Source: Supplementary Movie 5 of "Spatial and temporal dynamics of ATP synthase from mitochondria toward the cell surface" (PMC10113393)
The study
ATP synthase, normally in the mitochondrial inner membrane, had earlier been reported on the surface of some cancer cells. The authors use proteomics, gene expression analysis and live imaging of cultured human lung cancer and neuroblastoma cells to ask how it gets there.

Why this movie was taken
To follow ATP synthase, mitochondria and the plasma membrane together in a live cell. One cell is shown in a single merged confocal panel. The cell expresses ATP synthase subunit beta fused to photoactivatable GFP (ATP5B-paGFP, green, switched on with 405 nm light). MitoTracker Red marks mitochondria (red) and CellMask Deep Red marks the plasma membrane (shown in blue); green and red overlap looks yellow. The line is probably A549 (lung cancer), but this is not stated for this movie. No drug or knockdown is mentioned. The methods give one image every 0.4 s for 15 min, but this file has only about 20 distinct frames, so its true interval is unsure. No clock or scale bar is visible. The white arrowhead was added by the authors.

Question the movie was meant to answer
How are ATP5B-paGFP, mitochondria and the plasma membrane positioned relative to one another over time, and does any of the signal move?

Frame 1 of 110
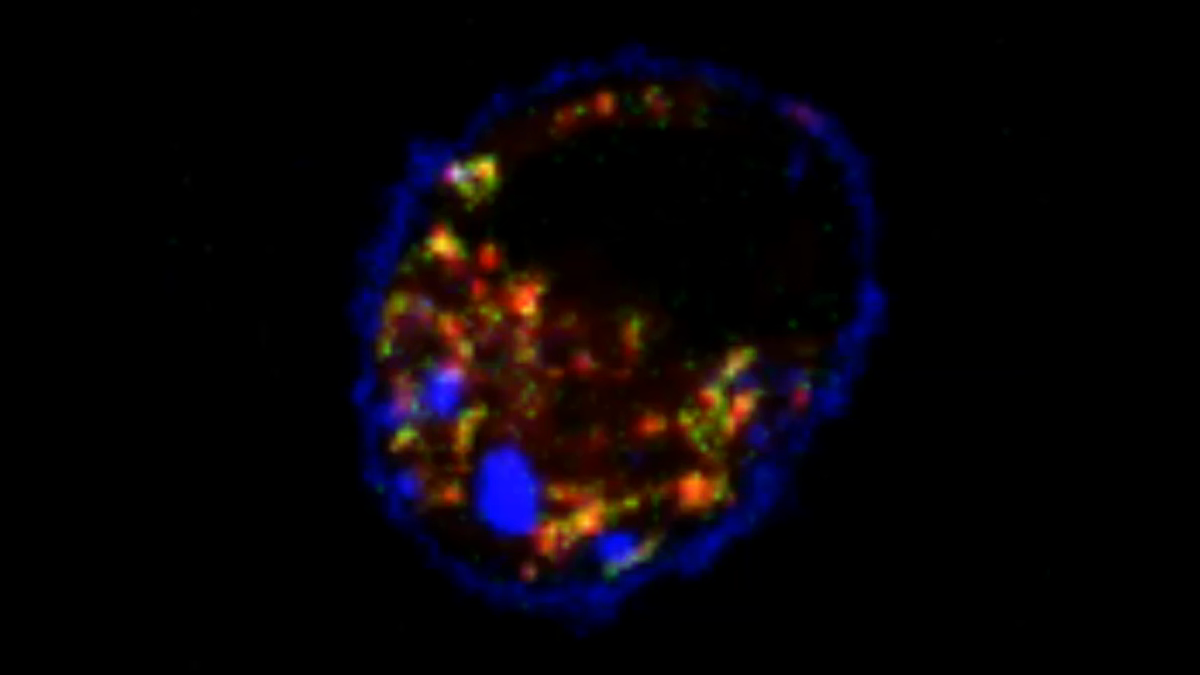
ATP synthase normally sits in the inner mitochondrial membrane, where proton flow back into the matrix drives its rotor and the catalytic beta subunits make ATP. The beta subunit is encoded in the nucleus, made in the cytosol and imported, so ATP synthase at the cell surface must either leave with or from mitochondria, or bypass them. Following ATP5B-paGFP against MitoTracker and CellMask tests whether the subunit approaches the plasma membrane alone or alongside mitochondria.

At the start, most ATP5B-paGFP lies on or beside MitoTracker-positive mitochondria, as expected if the fusion is imported. The mitochondria appear as short pieces and clumps rather than a long network, perhaps because the cell is rounded or because one optical section cuts through tubules. They crowd to one side of a large unlabelled region, probably the nucleus, with a few in the thin cytoplasm beyond it. Some spots are dominated by either ATP5B or MitoTracker, which could reflect uneven photoactivation or expression as easily as ATP5B outside mitochondria.

CellMask outlines a continuous cell edge and fills several internal bodies, probably endocytosed membrane. A few mitochondrial clusters, including one beside the nuclear region, already abut the edge, but at this resolution contact cannot be told from proximity, and a single frame cannot show transport.

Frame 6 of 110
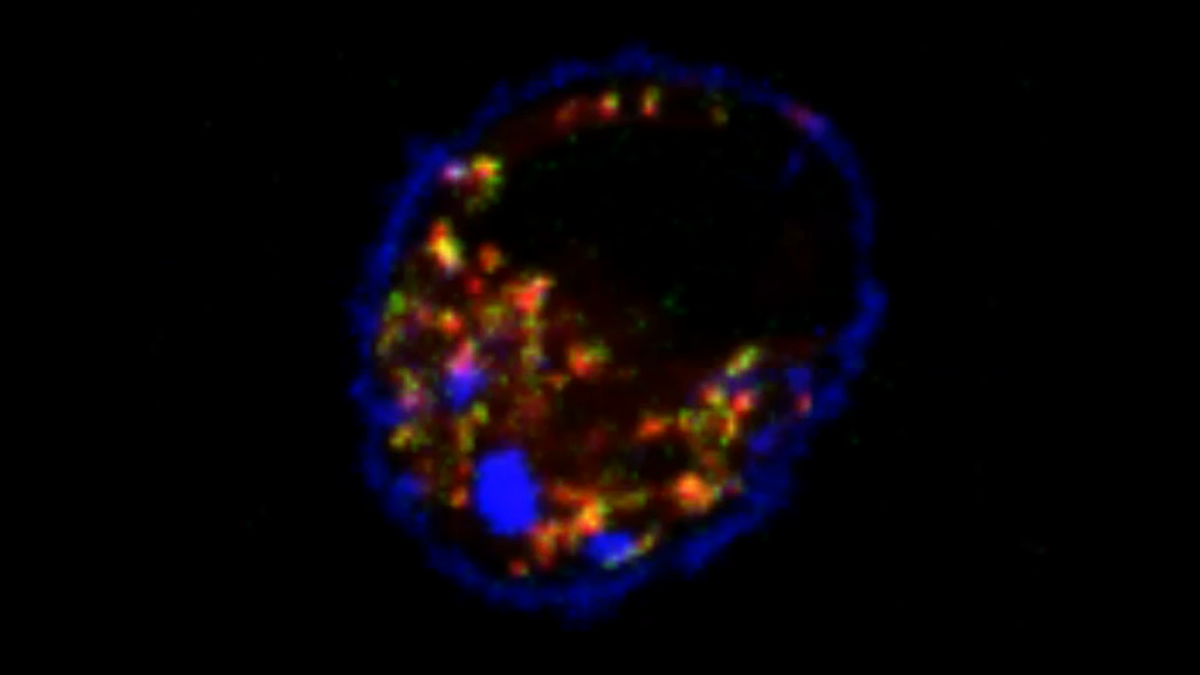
The mitochondria are shuffling locally while the cell stays put: the CellMask outline and the largest internal CellMask body barely change, so these small shifts are not whole-cell drift. Most ATP5B-paGFP stays on or beside MitoTracker-positive pieces, as expected if the subunit is carried within mitochondria. Short-range motion like this probably combines motor pulls on microtubules with jostling in crowded cytoplasm.

One clear change is beside the presumed nucleus, where an ATP5B-rich mitochondrial piece has vanished from its earlier place, while a nearby MitoTracker spot is brighter and now has ATP5B beside it. The piece may have moved there, or one may have left the optical section as the other entered. Likewise, in the thin cytoplasm on the far side of the nucleus, a faint scatter of both signals has become one sharp mitochondrial piece, with MitoTracker about twice as bright and ATP5B brighter too; a mitochondrion probably came into the section or gathered there.

A smaller CellMask body has shifted inward, with MitoTracker signal still against its side. This fits a mobile endosome near a mitochondrion, but does not show contact or transfer. No ATP5B signal has clearly advanced to the cell edge; the clusters near it were already there.

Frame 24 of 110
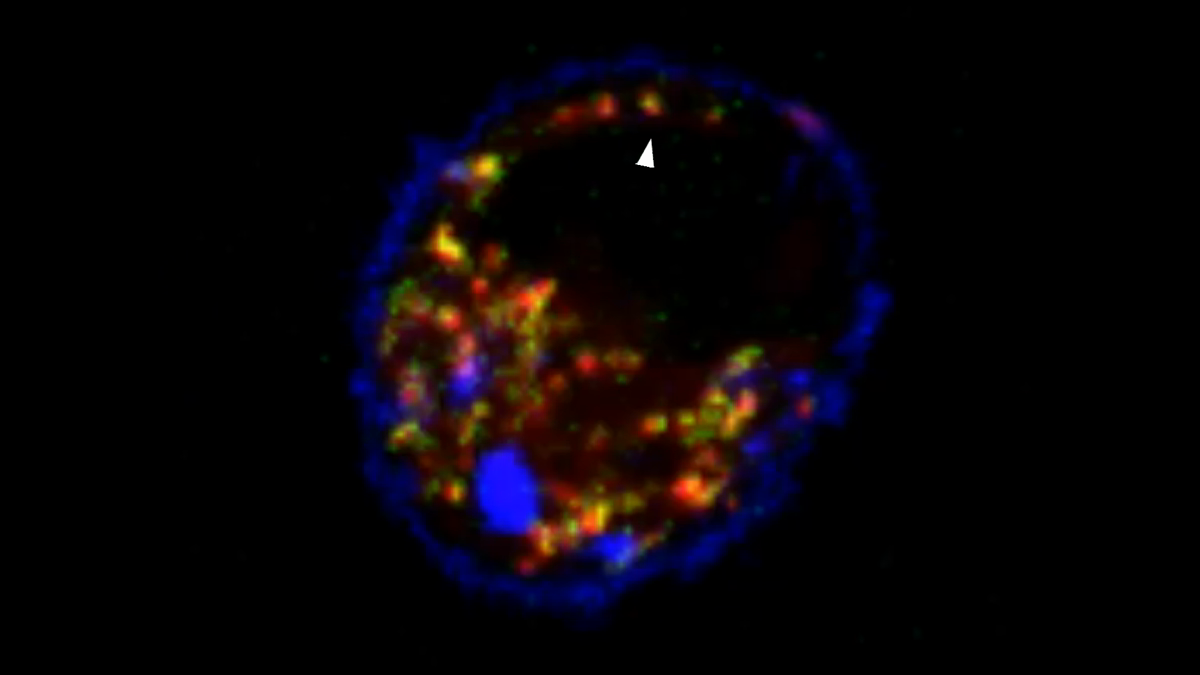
The authors' arrowhead picks out a small mitochondrion carrying ATP5B-paGFP in the thin cytoplasm between the presumed nucleus and the plasma membrane. There mitochondria lie close to the surface simply because space is narrow, so nearness alone does not show delivery. The marked piece has become rounder, most clearly in its ATP5B signal, but kept its place, with a gap still separating it from CellMask; it may have turned or shifted in depth. The movie holds one image while the arrowhead appears, so that pause says nothing about its mobility.

Deeper in the cell, the MitoTracker-rich spot and its adjoining ATP5B signal have separated into a rounder spot and a short ATP5B-bearing chain with some MitoTracker signal. Small mitochondria moving apart could explain this, but fission or ATP5B release cannot be inferred. Near the edge, an ATP5B-dominated spot has become more diffuse without entering the CellMask line. The mitochondrial population is still rearranging locally, with no clear outward transport yet.

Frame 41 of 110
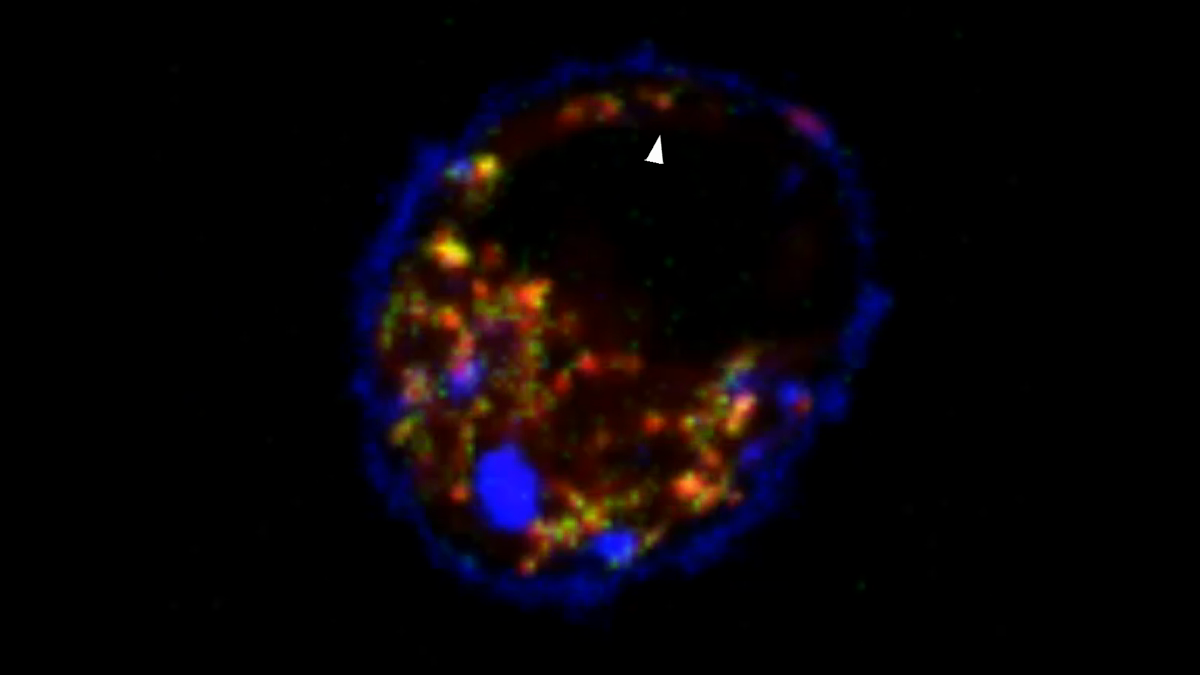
The marked mitochondrion makes a small move within the thin cytoplasm, shifting slightly along the cell edge and marginally toward it while changing from a rounded spot to a piece drawn out along the edge. A neighbouring mitochondrion in the same strip keeps its place, so this is not drift of the whole cell. ATP5B-paGFP and MitoTracker move together, which fits the subunit riding within a mitochondrion, though a gap from CellMask remains. Both signals weaken on the moving piece, ATP5B by about half, probably because it has turned or shifted in depth. A short motor-driven step, passive jostling or a turn could each explain the move. Its fainter neighbour farther along the edge has nearly disappeared, probably by leaving the optical section.

Deeper in the cell, the chain beside the MitoTracker-rich spot has lost most of its ATP5B signal but kept MitoTracker, whereas the cluster beside the largest CellMask body has become relatively richer in ATP5B. Opposite changes argue against uniform bleaching alone; depth shifts and noise in a weak signal are likelier than ATP5B leaving or entering mitochondria. Near the plasma membrane, a small CellMask body now sits against a MitoTracker spot, but fusion or transfer is not shown.

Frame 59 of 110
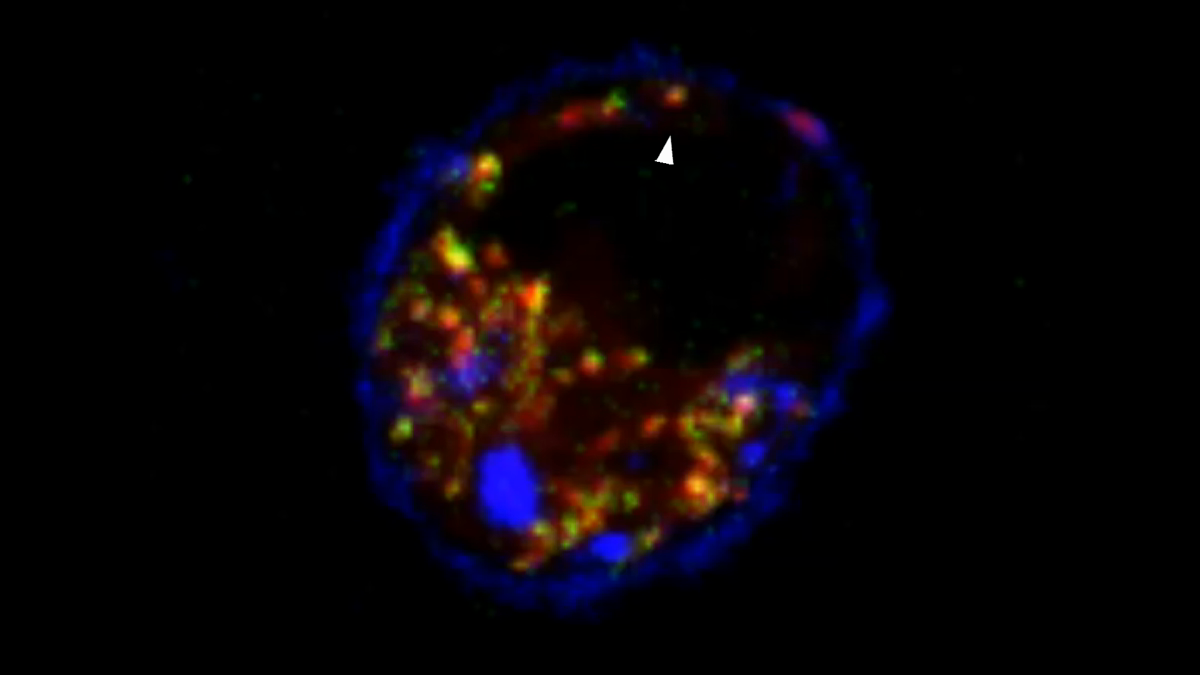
The marked mitochondrion takes another small step along the thin cytoplasm and closer to the plasma membrane, still carrying ATP5B-paGFP and MitoTracker together. A second shift in the same direction makes directed, motor-driven movement somewhat more plausible, though two short steps do not rule out jostling. It has rounded up and both signals have recovered, probably by turning or changing depth, and only a narrow gap now separates it from CellMask. This is approach, not docking or delivery of ATP synthase.

Deeper in the cell, ATP5B signal has reappeared on the MitoTracker-rich spot and at the end of its adjoining chain. That recovery supports the earlier reading that the loss reflected depth or weak-signal noise rather than subunit leaving the mitochondria.

Near the opposite edge, two CellMask bodies have brightened and now look almost continuous beside a mitochondrial cluster, overlapping one of its spots; they may be endosomes meeting or overlapping in depth. Meanwhile, a MitoTracker-positive patch within the CellMask line has brightened step by step since the start, with little ATP5B and no matching rise in CellMask. It could be a mitochondrion pressed into the cortex or dye collecting in the membrane, since MitoTracker Red can also label membranes weakly (PMC10917768); either way it does not show surface ATP synthase.

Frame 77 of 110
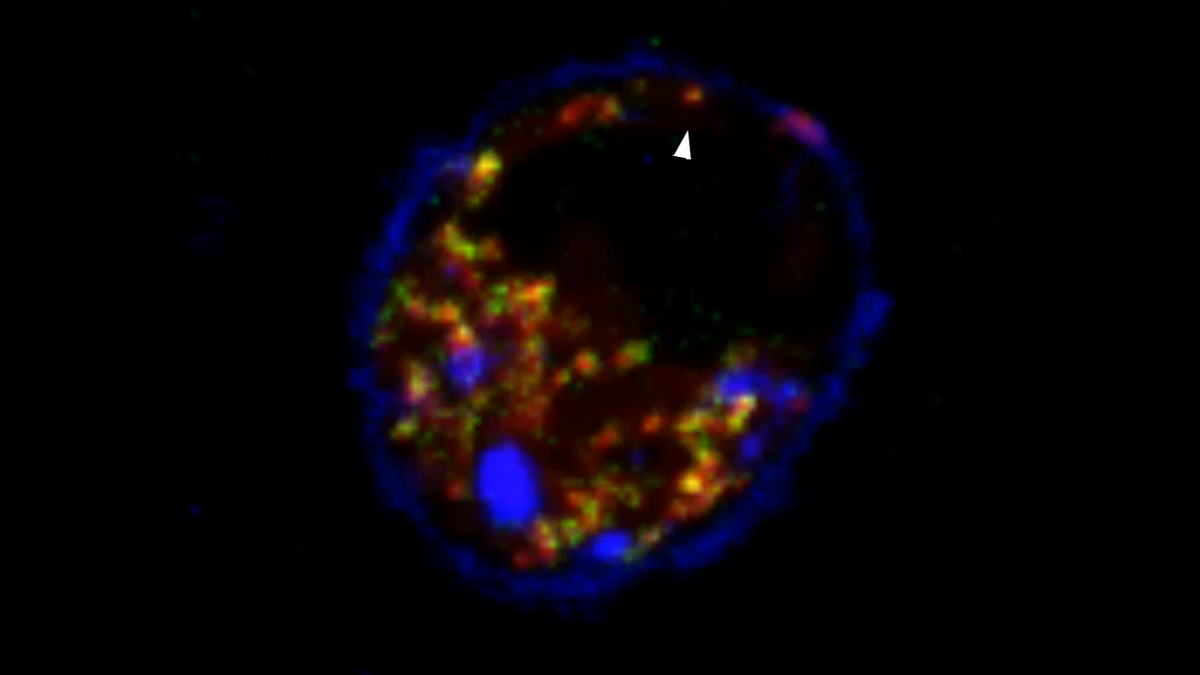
The marked mitochondrion takes a third and longest step in the same direction, travelling along the thin cytoplasm parallel to the plasma membrane more than toward it. Three successive steps one way, while a neighbouring mitochondrion in the same strip stayed put, favour a motor pulling it along a microtubule over drift or random jostling, although three steps are few and no track is labelled. The gap to CellMask narrows mainly because the cell edge curves inward here. The mitochondrion is smaller and dimmer but still carries ATP5B-paGFP with MitoTracker, so ATP synthase has not visibly separated or merged with the surface. An isolated ATP5B speck just outside the cell edge was not there before; one image cannot tell a released particle from noise.

On the far side of the presumed nucleus, an ATP5B-rich mitochondrion now bends toward a neighbouring MitoTracker spot and seems to join it, through contact, fusion or overlap in depth. Near the opposite edge, the mitochondrial spot that overlapped a CellMask body now shows ATP5B and MitoTracker with little CellMask, though the body, still joined to its partner, lies against its side. That favours proximity or overlap in depth over lasting fusion. The MitoTracker-positive patch stays in the CellMask line, slightly brighter again and still with little ATP5B.

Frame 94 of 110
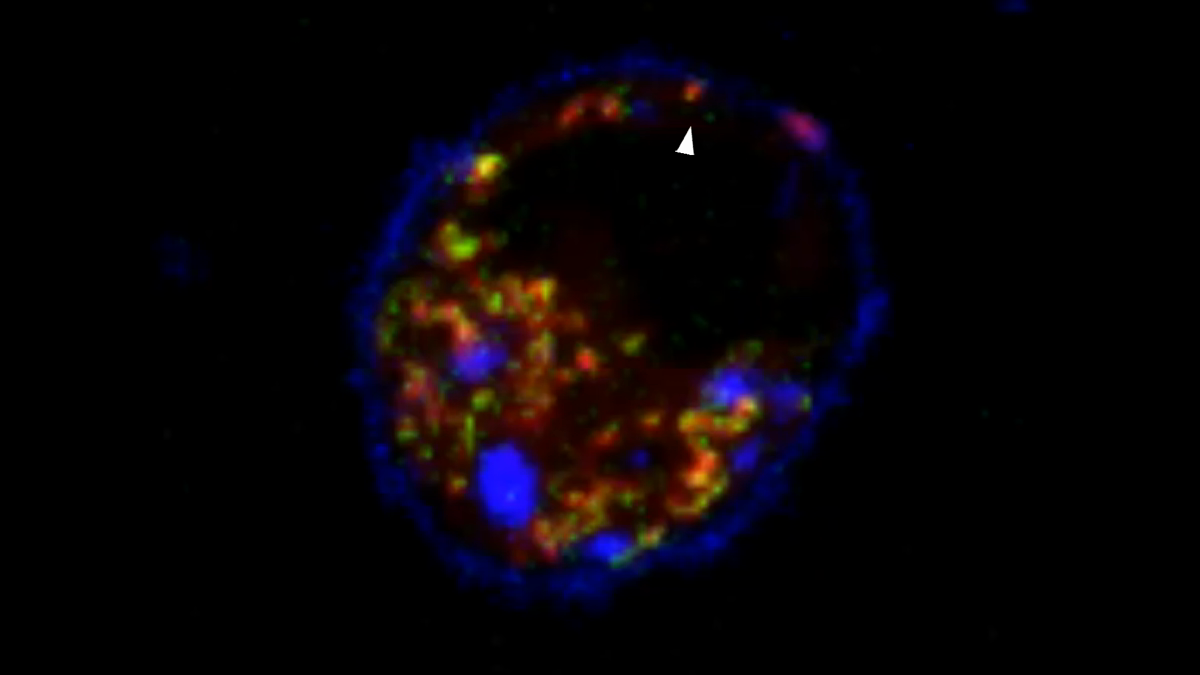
The marked mitochondrion shifts toward the plasma membrane: its travel along the thin cytoplasm stalls, and it turns and moves slightly outward until its outer end abuts the CellMask line. This is its closest approach so far. ATP5B-paGFP stays with MitoTracker, mostly at the inner part, so the subunit still appears to arrive with a mitochondrion rather than alone. At the outer end, a faint ATP5B signal overlaps both MitoTracker and CellMask. It is no stronger than stray specks seen along the edge in earlier images, so it may be the mitochondrion's tip, blur or noise. A motor, tethering or simple crowding could hold the mitochondrion there; abutting at this resolution does not show fusion or ATP synthase insertion into the membrane.

A CellMask body, faint before, now stands out beside the neighbouring mitochondrion in this same strip, probably an endosome entering the section. Near the opposite edge, the two CellMask bodies that had been joined are distinct again, the inner one larger and brighter and the outer one dimmer. This argues against full fusion but leaves overlap, or membrane exchange during contact, possible. The curved mitochondrial chain beside them has become more continuous, probably as tubules shift through the optical section.

Beside the presumed nucleus, an ATP5B-rich piece has shrunk and dimmed, probably by changing depth. The MitoTracker-positive patch has brightened further and moved inward with the cell edge, still with little ATP5B.

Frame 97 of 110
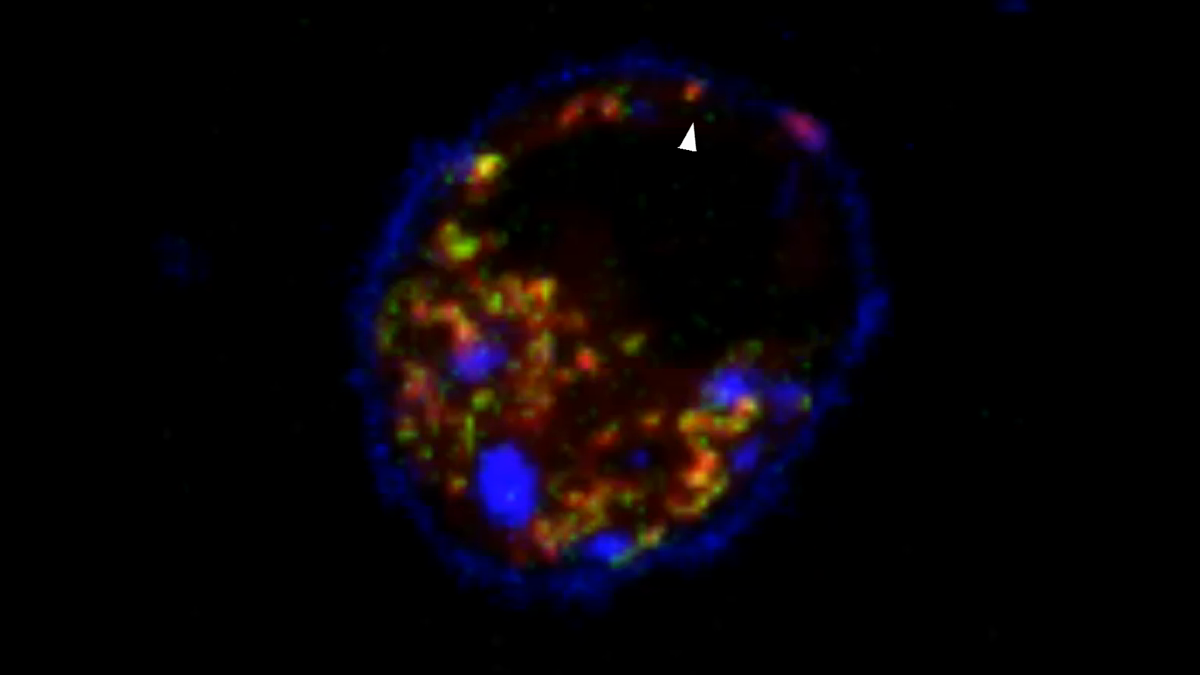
The cell shows no biological change over this interval: the marked mitochondrion still abuts the CellMask line with ATP5B-paGFP and MitoTracker together, and every other mitochondrion and CellMask body is exactly where it was. Even the faint speckle in the weak ATP5B signal is unchanged, so this is almost certainly one recorded image held while the authors' arrowhead slides toward the mitochondrion.

The apparent stillness therefore cannot be taken as evidence that the mitochondrion has docked, become tethered or paused at the plasma membrane. The closest approach so far still rests on a single recorded time point. Only a later image can show whether the mitochondrion stays at the membrane, moves away or leaves ATP5B behind there.

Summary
ATP synthase beta subunit is made in the cytosol and imported into mitochondria, so mitochondria that move carry it with them. The movie holds only seven distinct images, changing at frames 6, 24, 41, 59, 77 and 94. Throughout, most ATP5B-paGFP stayed on or beside MitoTracker-positive pieces, which shuffled locally beside the presumed nucleus while the cell stayed put. In the thin cytoplasm between the presumed nucleus and the plasma membrane, one small mitochondrion became distinct at frame 6 and kept its place at frame 24. It then took three steps in one direction along the cell edge (frames 41, 59 and 77), carrying ATP5B and MitoTracker together, while a neighbour in the same strip hardly moved. The steps add up to about 8% of the cell's width. By frame 94 that travel had stalled, and its outer end abutted the CellMask line. Later frames repeat that image, so they do not show that the mitochondrion stayed there. Movement along microtubules probably explains the steps, but no track is labelled. CellMask bodies, probably endosomes, also shifted among the mitochondria. Times are frame numbers because the true interval is unsure, so no speed can be given.

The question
The movie answers the question partly. ATP5B-paGFP mostly accompanies mitochondria, and the signal does move: the marked mitochondrion travels along the thin cytoplasm and slightly outward (frames 24, 41, 59, 77), reaching the CellMask line at frame 94. The still neighbour argues against whole-cell drift. This supports ATP synthase approaching the surface with a mitochondrion rather than alone. It does not show delivery. The total displacement is small, the final approach rests on one recorded image, and one optical section cannot separate contact from overlap. A faint ATP5B signal overlaps CellMask at the mitochondrion's outer end at frame 94, but it is no stronger than stray specks along the edge in earlier images. No ATP5B was seen leaving the mitochondrion or remaining in the membrane. Other mitochondria lay near the edge from frame 1, and one chosen example cannot show that outward movement is preferred.

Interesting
1. A MitoTracker-positive patch lies within the CellMask line, with little ATP5B, and brightens in every new image, about doubling from frame 1 to 94. CellMask there and MitoTracker elsewhere show no such rise, so neither constant bleed-through nor a general gain change explains it. It could be a mitochondrion moving into the section at the cortex, or dye in the membrane, since MitoTracker Red can label membranes other than mitochondria (PMC10917768). I am sure of the brightening, unsure of the cause. Z-stacks with a protein marker such as TOM20, plus single-dye controls, would test this.

2. One smaller CellMask body moves inward beside mitochondria. Near the opposite edge, the area bright in CellMask grows roughly fourfold from frame 1 to 94, as two bodies join (frames 59 and 77) and are distinct again at frame 94; the largest body barely moves. Mobile endosomes may meet mitochondria and each other, offering a possible exchange route. Confidence is moderate for movement and growth, low for contact. Rab5 or Rab7 labelling with fast volumetric imaging could test it.

3. An ATP5B-rich mitochondrion between the presumed nucleus and the nearby cell edge, the one that bends at frame 77, becomes relatively richer in ATP5B: the ratio in its area rises from about 0.4 to 0.7 between frames 1 and 94, while the whole-cell ratio stays near 0.5. This could reflect differences in import or membrane potential, but depth changes or uneven photoactivation are likelier. Confidence is low. A second matrix marker, a potential-sensitive dye and ratio measurements through depth would separate these.

